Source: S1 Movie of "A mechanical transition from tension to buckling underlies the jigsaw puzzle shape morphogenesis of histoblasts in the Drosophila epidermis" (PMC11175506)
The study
The authors image histoblasts, the precursors of the adult epidermis, in living anaesthetised Drosophila larvae, and use genetics, laser cutting, optical tweezers and computer simulations to study what sets the shape of these cells and of their junctions.

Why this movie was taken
It is part of the mechanical tests on histoblast junctions (goes with Fig 4E). A near-infrared laser trap (1,070 nm), used without a bead, pushes one point of a cell junction from side to side (horizontally) in a sinusoid with a period of about 2 s. Junctions are marked by E-cadherin:GFP (genotype listed for Fig 4), shown in grey, on a spinning disk microscope. Left panel: raw data, very noisy from bleaching and camera noise. Right panel: the same data denoised (non-local means). The arrow labelled "stimulus" marks the trapped point. The total frame is about 10 µm (not said whether this means one panel or both). The frame interval and exact larval age are not given, and no clock is printed.

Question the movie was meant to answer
When one point of a junction is oscillated, how do that point and the other junction parts in view behave?

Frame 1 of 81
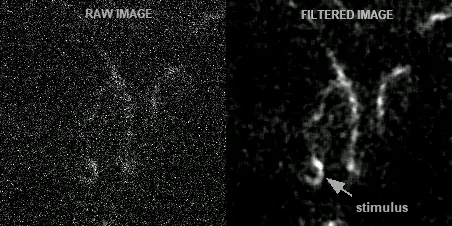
Histoblasts are small diploid cells set in nests among the much larger polyploid larval epidermal cells, held in reserve to build the adult abdominal epidermis. E-cadherin joins each cell to its neighbours in a belt of adherens junctions, and catenins couple that belt to cortical actin and myosin. In many epithelia, actomyosin tension pulls junctions nearly straight between vertices. Here the E-cadherin:GFP contacts curve instead: two branches leave a three-way vertex and run roughly side by side, apparently flanking part of one cell, and the trapped contact ends in a tight hook. Such bends suggest junctions with length to spare, under little tension, but shape alone cannot prove it.

The laser trap tests this by pushing directly on the contact beside the arrow. A taut, well-coupled junction should resist and pass movement along to the vertex and neighbouring contacts; a slack or strongly damped one should yield mainly near the trap. The opposite branch and the separate curved contact beyond it can report how far the push travels.

This single frame gives no displacement, and the hook could be native or already pushed by the trap. The patchy E-cadherin may reflect real clusters, but with so few photons, gaps are not evidence of broken adhesion.

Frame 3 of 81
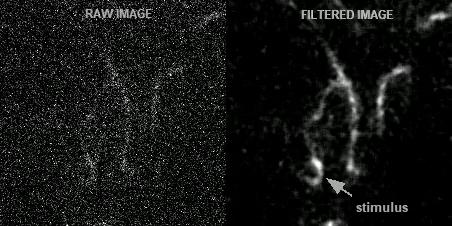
The trapped junction has begun to move, though too little to catch easily by eye: the hook shifts slightly away from the opposite branch, and the lower end of that branch shifts the same way by about as much, each by less than 0.1 µm. The vertex and the separate curved contact show no measurable shift yet. A step this small is near the noise of single frames, and two moments cannot tell a trap-driven swing from drift, but a movement shared by both branches raises the possibility that the push crosses the cell between them.

The E-cadherin belt on the trapped side can now be followed more continuously from the vertex down to the hook. That fits one unbroken contact, a path along which force could travel, and supports the earlier caution that its gaps came from scarce photons. New adhesion is an unlikely explanation, since the contact's outline stays the same while only the signal fills in.

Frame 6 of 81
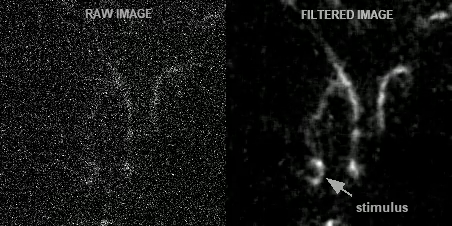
The trapped junction now yields toward its opposite branch, reversing its first small shift: the hook beside the arrow changes from a narrow J to a rounder curve bulging that way. The lower part of the opposite branch moves in the same direction by at least as much, building over successive frames, while the three-way vertex and the separate curved contact hardly move. That difference makes uniform tissue drift less likely, although each displacement is still only a little above the noise.

The shared movement and shared reversal suggest that the cytoplasm and cortex between the two branches carry some of the push, so force need not travel only along the E-cadherin belt through the vertex. One swing is thin evidence; both branches would have to keep turning together with the trap.

The stretch between vertex and hook looks fainter and partly doubled, so its earlier continuity is less secure. Blurred motion or scarce photons explain this better than E-cadherin loss over so few frames.

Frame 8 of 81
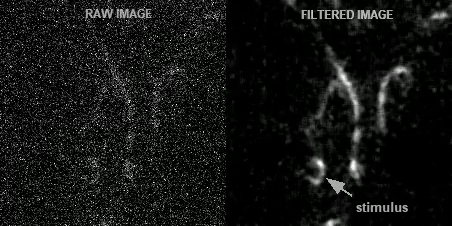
The trapped junction keeps swinging toward the opposite branch and reaches about its furthest point in that direction. The lower end of the opposite branch moves on with it by a similar amount, so the two still travel together and the space between them stays roughly constant. This strengthens the idea that the cell material between them passes on the push.

The movement now also shows further away: the separate curved contact, which had hardly moved, shifts the same way by less, and the vertex follows slightly. A displacement that is largest near the trap and weaker with distance fits a push spreading through cytoplasm and cortex, although a small drift of the whole field could add to these distant shifts. The return stroke will show which parts are truly driven.

The E-cadherin belt between vertex and hook remains faint, still best explained by scarce photons.

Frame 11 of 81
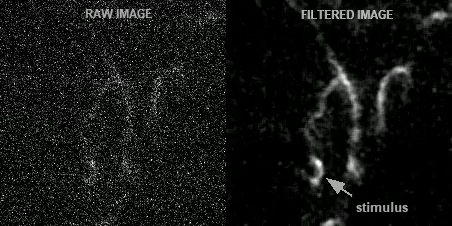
The trapped junction is on its return stroke: the hook beside the arrow eases away from the opposite branch and becomes a little narrower, and the lower end of that branch comes back with it by the same amount. The vertex and the separate contact also come back, by less. Turning together with the hook makes slow drift a poor explanation and supports a push carried across the cell between the two branches, weakening with distance.

The E-cadherin belt between vertex and hook is clearer again, which argues against adhesion loss there. It runs a winding path, bowing away from the opposite branch before reaching the hook. A contact longer than the direct distance between its ends could bend near the trap by rearranging its slack, pulling little on its vertex. That fits low tension, as in the Drosophila amnioserosa, where wavier junctions recoil more slowly when cut (PMC6291457), although cortical stiffness or drag from surrounding cytoplasm could also limit the movement. The waviness may be partly exaggerated by denoising, since the raw signal there is barely visible.

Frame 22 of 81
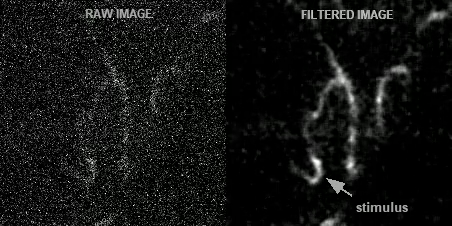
The trapped junction goes through a full further cycle under the stimulus: the hook swings away from the opposite branch (near frame 13), toward it (near frame 18) and away again by frame 22. The lower opposite branch makes the same swings at the same moments and over at least the same distance, with the separate contact following more weakly. Repeated turning in step shows that the branch facing the trapped contact is driven too, probably through the cytoplasm and cortex between them. The excursions are small, less than 0.1 µm to each side, and leave no lasting stretch, straightening or rupture; the hook's far arm is now easier to follow, making a rounded U.

The belt between vertex and hook fades, then reappears along much the same outward bow. That weakens adhesion loss as the explanation and makes the bow less likely to be a denoising accident. A preserved bend fits a contact with spare length under little net tension, but cortical bending stiffness or confinement by neighbouring cells could also maintain it, so this persistence alone does not measure tension.

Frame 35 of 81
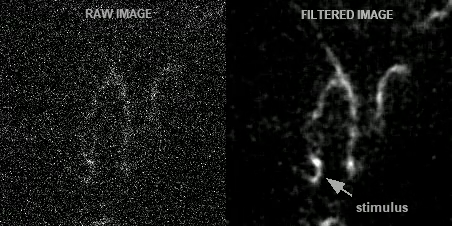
The trapped junction still holds its hook, with no lasting displacement, straightening or rupture, so the repeated pushing leaves the contact's overall layout intact. During this interval the hook beside the arrow leaned toward the opposite branch (near frame 28) and came back (near frame 33). The lower end of that branch leaned and returned with it by at least as much, and the separate contact by about half, while the vertex moved little. The push therefore reaches the facing contact at nearly full size, which fits cytoplasm and cortex between the branches moving with the trapped point. A recoverable shift would fit a slack contact bending near the trap, though an elastic cortex could restore it too.

The stretch between vertex and hook has dissolved into haze, and the hook's far arm is fainter, while the other contacts remain clear. Blurred movement, slight defocus or too few photons could explain this local fading; detachment seems less likely because the hook keeps its place. The outward bow I relied on earlier is now too poorly resolved to measure spare length.

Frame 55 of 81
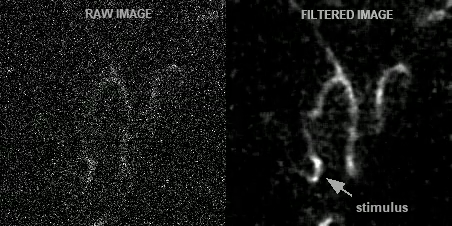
The trapped junction is still one adhesive contact running from vertex to hook: the stretch lost in haze last time is visible again as a thin thread in nearly the same place. That makes detachment under the repeated pushing unlikely, and scarce photons or slight defocus remain the better explanation for the fading. The contact's path is also clearer. It descends from the vertex, steps sharply away from the opposite branch, then bends back into the hook. This restores some support for spare length under low tension, although cortical stiffness or neighbouring cells could hold the same folds.

The hook and the lower end of the opposite branch swing together through two more cycles, toward the opposite side near frames 38 and 48 and back near 43 and 53, by similar amounts. The separate contact swings with them about half as far, and the vertex less clearly. The push thus spreads across the cell between the branches and beyond, fading with distance. The junctions show no clear lasting deformation.

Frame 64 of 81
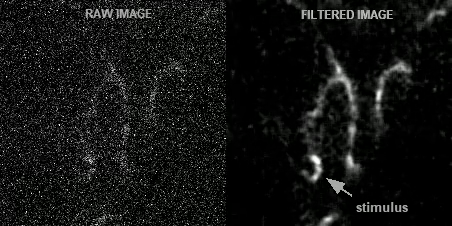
The trapped junction keeps its curved form through another cycle of pushing: the hook swings toward the opposite branch near frame 58 and away from it by frame 63 to 64, where it makes a rounder, more open C. The opposite branch, not only its tip, swings the same way by at least as much, and the separate contact and vertex follow by less. The push still leaves no lasting stretch, so the displacement is recovered each time, whether by the trap's own return or by elasticity of the cortex.

At the lower end of the opposite branch a short foot of E-cadherin signal, already visible in some earlier frames, stands out again, pointing away from the trapped side. Its signal is no stronger than earlier in the movie, so new E-cadherin is unlikely. Probably it is a bend or continuation of the contact that becomes distinct when the branch above swings off toward the trapped side.

The thread between outward step and hook has again spread into haze, while the step itself persists. That supports a winding contact, but its lower path is too uncertain to measure spare length. Defocus or too few photons explain the fading better than lost adhesion.

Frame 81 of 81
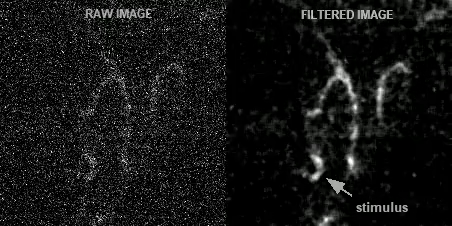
The trapped junction ends the movie still hooked and in place after about eight regular cycles of roughly ten frames each. In this last interval the hook leans toward the opposite branch near frame 68, away near 73, toward it again near 78 and is easing back at frame 81. The lower opposite branch makes the same swings at the same time and over the same distance, while the separate contact and the vertex follow by about half. A facing contact that moves as far as the trapped one, without visible delay, means that the push is carried across the cell, probably by cytoplasm and cortex, rather than only along the E-cadherin belt through the vertex.

The outward step persists as a sharp sideways kink, the most reliable sign of a winding contact. Repeated pushing neither straightens it nor leaves the vertex displaced, which fits spare length under low tension, though cortical stiffness or drag could also limit the response.

The foot on the opposite branch is again a faint blur, as its visibility changes while the branch swings. The haze between step and hook remains unresolved.

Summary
Histoblasts adhere through E-cadherin belts coupled to cortical actomyosin. The trapped contact is winding: it leaves a vertex, kinks away from the opposite branch and turns through a hook. Driven by the trap, the hook swings from side to side about once every ten frames, away from the opposite branch near frames 3, 13, 23 and so on, and toward it near frames 8, 18, 28 and so on, for about eight cycles. If this is the 2 s drive, frames are roughly 0.2 s apart and the movie lasts 16 s. The swing is small, about 0.07 µm to each side if one panel spans 10 µm, or half that if both do. The branch facing the hook across the cell swings just as far, in step with it. The movement fades farther away. Hook, kink and vertex keep their layout throughout. A slow shift along the trapped contact toward the vertex, about 4 pixels in all, is shared even by contacts that do not oscillate, so it is probably tissue or stage drift. Tension was not measured.

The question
Largely answered. The trapped point follows the push rhythmically, without visible rupture or lasting deformation (frames 22, 55, 81). The response is not confined to it: the lower opposite branch, about 1.5 µm away if one panel spans 10 µm, moves 1.0 to 1.25 times as far as the hook with no resolvable delay (under about 0.02 s). The long arm of the separate contact moves about half as far, and seems to lag by roughly 0.05 s. The upper part of the trapped contact moves about half as far, and the vertex about 0.4 times as far, perhaps 0.1 s late. The top of the separate contact and the farthest contact show no oscillation above noise, so this is not a vibration of the whole field. The push therefore spreads a few micrometres and weakens with distance. Because the facing branch moves more than the vertex and no later, the push probably crosses the cell through cytoplasm and cortex rather than running only along the belt. The lags are small and the distant ones uncertain.

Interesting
1. The facing branch moves as much as the trapped one. I am confident of the movement, not of its cause. The cell between them may move as a block, the branches may join out of view, or the trap may pull an organelle between them; in chick epiblast, trapped vesicles usually did the pushing (PMC7033729). Imaging organelles with a membrane marker, and moving the trap off the junction, would separate these.

2. The sideways kink survives pushing (frames 22, 55, 81), and the hook returns at each cycle without ratcheting. The kink could store spare length: in the amnioserosa, wavier junctions recoil more slowly when cut (PMC6291457). Neighbours or a stiff cortex could also hold it. Because the trap drives the return, this does not prove elasticity. Cutting the contact and measuring recoil, switching the trap off mid-push and varying its period would help; moderate confidence.

3. E-cadherin is brighter at the hook and at the lower end of the opposite branch than along the thread between kink and hook, and this thread dims each time the hook swings toward the opposite branch. Adhesion might concentrate at bends or vertices, but the thread may simply tilt out of focus; low confidence. Fast z-stacks with a membrane marker, before and during trapping, would test this, and photobleaching recovery would show whether E-cadherin is more stable at the bends.

